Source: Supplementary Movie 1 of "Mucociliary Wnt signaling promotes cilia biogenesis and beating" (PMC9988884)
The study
The authors use the mucociliary skin of Xenopus tropicalis (frog) embryos to ask whether Wnt signalling acts in motile cilia and what it does there. They knock down Wnt pathway components by injecting antisense morpholinos (Mo) into early embryos and examine the multiciliated cells (MCCs) of the skin.

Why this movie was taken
It is the control of a set of four; the others show embryos with ccny/ccnyl1, lrp6 or β-catenin knocked down. This embryo received control morpholino (label "Co Mo"). Single panel, greyscale, no fluorescent marker: the methods for high-speed imaging describe live embryos held between coverslips and filmed by differential interference contrast with a 20x water-immersion objective, to visualise cilia motion on MCCs. Recorded at 993 frames per second; one second (993 frames) is shown, slowed to 60 frames per second. About half the frames in the file are distinct. No clock or scale bar seen in the frames supplied; the methods give 0.43 µm per pixel, but whether this file keeps that scale is unsure. Exact stage is not stated for this movie (probably about stage 28).

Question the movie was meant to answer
What do the cilia of skin multiciliated cells do over one second in a control-injected embryo?

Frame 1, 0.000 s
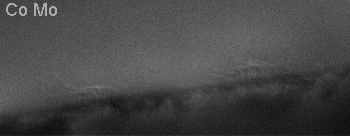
The embryo's skin is a mucociliary epithelium, seen here in profile against the water. Two multiciliated cells each raise a tuft of fine cilia from an otherwise smooth outline. The bare stretch between them fits the known tissue plan, in which MCCs are scattered among mucus-secreting goblet cells and smaller secretory cells and ionocytes.

From other work, each MCC carries roughly a hundred or more motile cilia, anchored by basal bodies whose shared orientation sets the stroke direction. Axonemal dyneins slide the microtubule doublets to bend each cilium, giving a fast power stroke and a slower recovery stroke near the surface, usually at some tens of beats per second. Together the tufts drive fluid along the skin. The study asks whether Wnt components act within these cilia; the control morpholino should leave them intact, so this embryo sets the baseline for the knockdowns.

At this instant both cells have assembled cilia long enough to stand clear of the surface. The cilia are not all upright: many lie bent over the cell in low arcs, and some reach out nearly parallel to the skin on the same side of both tufts. That probably reflects a shared beat axis, but one frame cannot show whether they are moving or which stroke this is.

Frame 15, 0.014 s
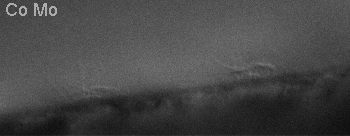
The cilia of both cells are beating, and their shape changes within a few milliseconds while the skin beneath stays still. In the tuft on the higher part of the slope, a cilium stands nearly straight at 0.005 s. By 0.007 s a straight cilium leans toward the side where both tufts already reached out, and by 0.014 s the cilia there lie low. If these are the same cilium or a close group, this is probably the power stroke: dynein-driven sliding swings a stiff, extended axoneme through the water.

Other cilia on that cell stay arched close to the surface, as expected in recovery, so the tuft holds several phases at once. The same has been seen in side views of Xenopus skin, where one cell's cilia occupy all parts of the beat cycle (PMC7616087). Such staggering can come from metachronal coordination, which in other tissues is partly hydrodynamic, but it alone does not show a travelling wave.

The second cell also raises cilia at 0.007 s and leans them the same way by 0.012 s, supporting a shared beat axis. The interval is too short to give a beat frequency.

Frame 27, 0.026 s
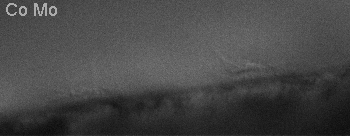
Both cells deliver further power strokes toward the same side, but at different times. The downslope cell goes first: a faint, upright cilium at 0.014 s leans over by 0.018 s and is low by 0.024 s, and another faint upright one stands in the tuft by 0.026 s. In the upslope cell a faint upright shaft stands above low arcs at 0.020 s. A long cilium, or a tight bundle, is already leaning clear of the tuft at 0.022 s and swings toward the skin by 0.026 s. At 0.024 s its outer part is steeper than its base, probably because bending begins near the base while water drag holds back the tip.

A common direction with an offset of several milliseconds suggests that basal-body orientation is shared while timing is set locally. The other cilia of the upslope tuft stay curved near the skin, as in recovery. The upslope cell had upright cilia at 0.005 and about 0.020 s, but these probably are different cilia, so that gap is not a beat period.

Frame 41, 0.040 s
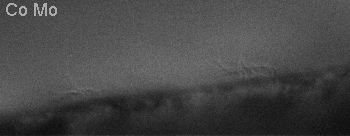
Both cells send further cilia through the power stroke, this time almost together. At 0.028 s a faint upright cilium stands in each tuft. By 0.031 s straight cilia in both lean toward the usual side, two or more of them on the upslope cell, and by 0.035 s most lie low. The several-millisecond offset noted earlier is therefore not a fixed lag between the cells, which suggests their timing is at most loosely coupled.

From 0.035 to 0.038 s the upslope tuft is mostly low arcs, as expected in recovery, when a cilium bends close to the skin to reduce drag and limit backflow. By 0.040 s cilia are rising or leaning again in both tufts.

The downslope cell has now shown raised cilia near 0.007, 0.014, 0.028 and 0.040 s. At the beat rates usual for this skin, that is too often for one cilium, so different cilia are probably taking turns, keeping the push on the water more continuous.

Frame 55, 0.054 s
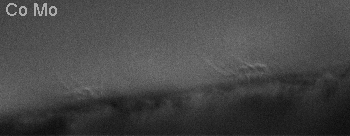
Both cells go through another round of power strokes toward the same side, and the upslope tuft shows several beat phases at once. One of its cilia stands long and straight at 0.042 s while others lie low. By 0.047 s a shorter visible shaft leans at the tuft's leading edge, and by 0.054 s two sets of cilia reach out from different parts of the cell. The outermost set curves, nearly flat near the base with the tip still raised, which supports the earlier idea that drag holds the outer part back.

Behind them, upright shafts seem to meet a low, flat canopy. These are probably cilia in recovery, with the part below the bend already upright and the outer part still folded over, though overlap in profile could produce the same pattern.

The downslope cell passes through low arcs at 0.045 s, shows a faint upright shaft at 0.046 s and upright shafts again at 0.050 s. A straight, leaning cilium at 0.052 s appears lower and more curved by 0.054 s. Raised cilia thus return after only a few milliseconds and at uneven gaps, which still fits different cilia taking turns.

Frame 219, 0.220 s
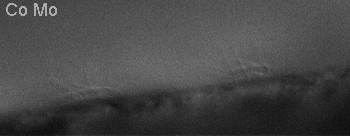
Beating continues in both cells with no visible change in direction or reach, and the skin contour holds still, so the dynein-driven motion is being sustained rather than arriving as one burst. The downslope cell shows this best. A tall, nearly straight cilium at 0.179 s is followed by a long, low curve on the usual side at 0.185 s. By 0.183 s another cilium already stands upright farther back on the same cell, and it leans over in turn by 0.187 s. Upright or leaning shafts at 0.200 and 0.213 s each give way to low cilia about 7 ms later.

Gaps between raised cilia therefore range from about 4 ms to more than 10 ms. The 4 ms offset at 0.179-0.183 s comes from two cilia seen together on different parts of the cell, which supports turn-taking directly. None of these gaps is one cilium's period.

In the upslope tuft, cilia arch toward the trailing side at 0.172-0.179 s, probably in recovery, and at 0.206 s several neighbouring arches line up across the cell. That spacing fits successive groups at staggered phases, although overlap in profile means no travelling wave can be claimed.

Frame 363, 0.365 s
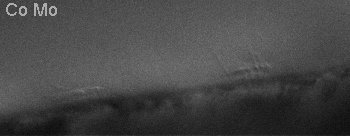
The strokes now have a visible effect: the skin is moving water. A small particle, little more than one cilium length above the surface, is carried in the power-stroke direction from the bare skin between the tufts, over the downslope cell, and out of view at 0.331 s. Its pace roughly doubles above that cell, where it covers nearly one cilium length in 14 ms (0.270-0.284 s). Beyond it, from 0.310 to 0.331 s, it settles to about two-thirds of a length in 20 ms. So the push is strongest just over the tuft and weaker beyond it. In other Xenopus work each multiciliated cell likewise acts as a local force on the water, and the flow evens out only higher above the skin (PMC7616087).

This strengthens the reading of strokes toward this side as power strokes. One particle cannot exclude background flow, and its changing sharpness means that it also moves in depth.

The cilia keep the same reach and direction as at 0.220 s. The upslope cell's long cilium is raised at 0.325 s, and a leaning one reaches out at 0.331 s. By 0.358 s that tuft is a low canopy, probably in recovery, and by 0.365 s several shafts rise from it.

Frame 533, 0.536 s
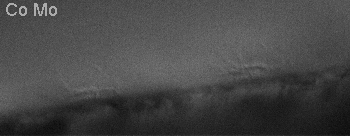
Both cells keep beating toward the same side with similar reach and a steady skin contour, so there is no sign that the motor activity is fading halfway through the second.

The upslope cell shows the bend within one stroke especially well. Two nearly straight cilia stand at 0.496 s. By 0.502 s a cilium, perhaps one of these, lies almost flat near its base with its outer part still turned up, and by 0.506 s the tuft is a low canopy. This again fits a bend that starts near the base while drag delays the tip.

The cells' relative timing also shifts. The upslope cilia are raised at 0.496 s while the downslope tuft is low, the reverse holds at 0.506 s, and both have leaning cilia at 0.516 s. Single raised cilia come at uneven gaps, but over the half-second so far each tuft's pattern repeats: about every 54 ms upslope (18-19 Hz) and 62 ms downslope (16 Hz). These rates are a little below the 20-30 Hz reported for Xenopus laevis skin (PMC7616087). Two cells running at different rates must slip past each other, so the varying lag fits a shared stroke direction without locked timing.

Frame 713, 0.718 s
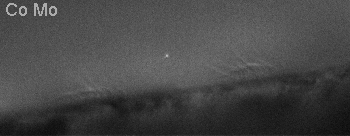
The control cells still push water along the skin, and a second particle now shows where the push acts. It comes into focus above the upslope tuft and is swept off its leading side at 0.673-0.681 s, covering almost one cilium length in 8 ms, about as fast as a cilium's tip in the power stroke. From 0.683 to 0.718 s it travels on over the bare skin toward the downslope cell, in the power-stroke direction and about one cilium length above the surface.

Its pace falls as it leaves the tuft. It still moves fairly fast until about 0.698 s, then takes some 33 ms per cilium length from 0.700 to 0.718 s. Distance from the beating cilia explains this slowing at least as well as pulses in time, although cilia also reach forward at 0.691-0.698 s and the tuft is a low canopy afterwards, so the two cannot be separated here. The flow nevertheless reaches across non-ciliated skin. The particle also sharpens as it goes, so its path is partly in depth.

Stroke direction, reach and the mixed phases in both tufts look unchanged since 0.536 s, so beating remains sustained.

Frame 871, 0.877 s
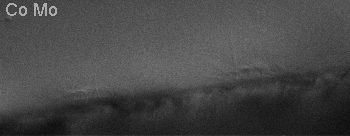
The particle seen between the tufts goes on over the downslope cell, so transport carries from one multiciliated cell to the next. As it passes above that tuft it speeds up two- to threefold, covering almost one cilium length in about 12 ms near 0.760-0.772 s while cilia lean in the power stroke beneath it. It rises slightly over the cell, sinks beyond it, and leaves the view at 0.823 s. A surge directly over a tuft fits a local push from each cell. Another particle, roughly two cilium lengths up, drifts the same way from 0.831 to 0.877 s at a slower, steady pace, as expected if the flow smooths out away from the cilia, although a background flow could add to it.

The upslope tuft shows what is probably the return half of the cycle. Its cilia reach out on the leading side at 0.843 s, and by 0.857 s they form two arches, the front one nearly flat with a raised tip. That front canopy then shifts gradually toward the trailing side until 0.877 s, when a faint upright cilium stands in the tuft. A slow, low return of at least 20 ms after power strokes of about 5-8 ms fits the fast-slow asymmetry that gives net flow. A metachronal wave passing between different cilia could look similar. Stroke direction, reach and skin contour remain unchanged.

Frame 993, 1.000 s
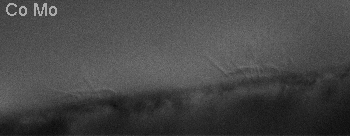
The control cells end the second still beating, with the same stroke direction and reach, so dynein-driven motility is sustained throughout. Different parts of the upslope cell take turns. At 0.946 s a long cilium leans from the rear half of its tuft while others already lie low at the front with raised tips. Another set leans at its trailing edge at 0.980 s, where rounded low arches follow by 0.986-0.993 s. At 1.000 s a straight cilium leans out at the leading edge, ahead of a canopy over upright shafts. This supports staggered phases, though it cannot fix the direction of any metachronal wave.

The downslope cell raises cilia at about 0.948, 0.964, 0.974, 0.990 and 0.998 s, at uneven gaps of roughly 8-16 ms that again fit groups taking turns. Underneath, each tuft keeps its own rhythm to the end, with its pattern repeating about every 53 ms upslope and 63 ms downslope (about 19 and 16 Hz). These are rhythms of groups, since no single cilium could be followed through a whole cycle.

Together, the directional strokes, low returns and particle transport form a baseline of working, flow-producing cilia. The role of Wnt can be judged only against the knockdown movies.

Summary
Multiciliated cells in the frog embryo's skin turn dynein-driven bending of many cilia into directed water flow. Two such cells, separated by non-ciliated skin, beat throughout the second with no visible change in stroke direction or reach. Straight cilia swing to one side in about 5-8 ms (for example 0.028-0.035 s). Others lie curved near the skin, and one probable recovery lasts at least 20 ms (0.857-0.877 s). High in the tufts the cilia sweep in the stroke direction roughly four times faster than the low arcs shift back the other way. This fast-slow asymmetry, expected from other work to drive net flow, fits the particles carried in the stroke direction, one leaving view at 0.331 s and another followed from 0.673 to 0.823 s.

Each tuft holds several phases at once, so different cilia seem to take turns. In the kymograph through the upslope tuft, slanted streaks recur from start to end, with no long arrest. Individual streaks are irregular, but each tuft's pattern repeats, about every 53 ms upslope and 63 ms downslope (about 19 and 16 Hz). That is a little slower than the 20-30 Hz reported for Xenopus laevis skin (PMC7616087). The two cells share a direction, but their relative timing varies.

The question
In this control embryo, the cilia beat continuously, asymmetrically and toward one side, and nearby particles move the same way. The movie answers the descriptive question clearly for these two cells: strokes at 0.028-0.035 s, bending within a stroke at 0.496-0.502 s, continued beating at 0.946-1.000 s, and a stable rhythm of 16-19 Hz. It answers only partly how the beat works. Overlapping cilia in profile hide complete cycles of single cilia, complete recovery strokes and the direction of any metachronal wave, and background flow was not excluded. Alone, it says nothing about Wnt. That needs the knockdown movies and measurements across many embryos.

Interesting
First, cilia repeatedly form a low canopy over upright shafts (0.047-0.054, 0.358 and 1.000 s). In the kymograph its outer edge keeps a similar height but comes and goes over tens of milliseconds. The shafts may be the already straightened lower parts of recovering cilia and the canopy their folded outer parts, with groups recovering together and so limiting backflow. I am moderately sure of the canopy, less of its cause. Sparse membrane-GFP labelling with fast imaging from above would separate grouping from overlap.

Second, the two cells share a stroke direction but not a fixed lag (nearly together at 0.028-0.031 s, opposed at 0.496 and 0.506 s). Their different rhythms explain this: they should slip a whole cycle in under half a second. Orientation may be set across the tissue and timing within each cell. I am fairly sure of the different rhythms in this pair. Longer recordings at different cell spacings and medium viscosities would test whether hydrodynamic coupling can lock them.

Third, particles about one cilium length above the skin speed up two- to threefold as they pass over a tuft and slow over bare skin. This was seen over the downslope cell for both particles (0.270-0.284 and 0.760-0.772 s) and on leaving the upslope cell for one (0.673-0.681 s). A particle about two lengths up moved slowly and steadily. Each cell may therefore act as a local pump whose effect evens out with height, as flow measurements in Xenopus indicate (PMC7616087). I am fairly sure of the surges, but pulses in time and movement in depth could contribute. Dense tracer beads imaged with the cilia would separate place from time.

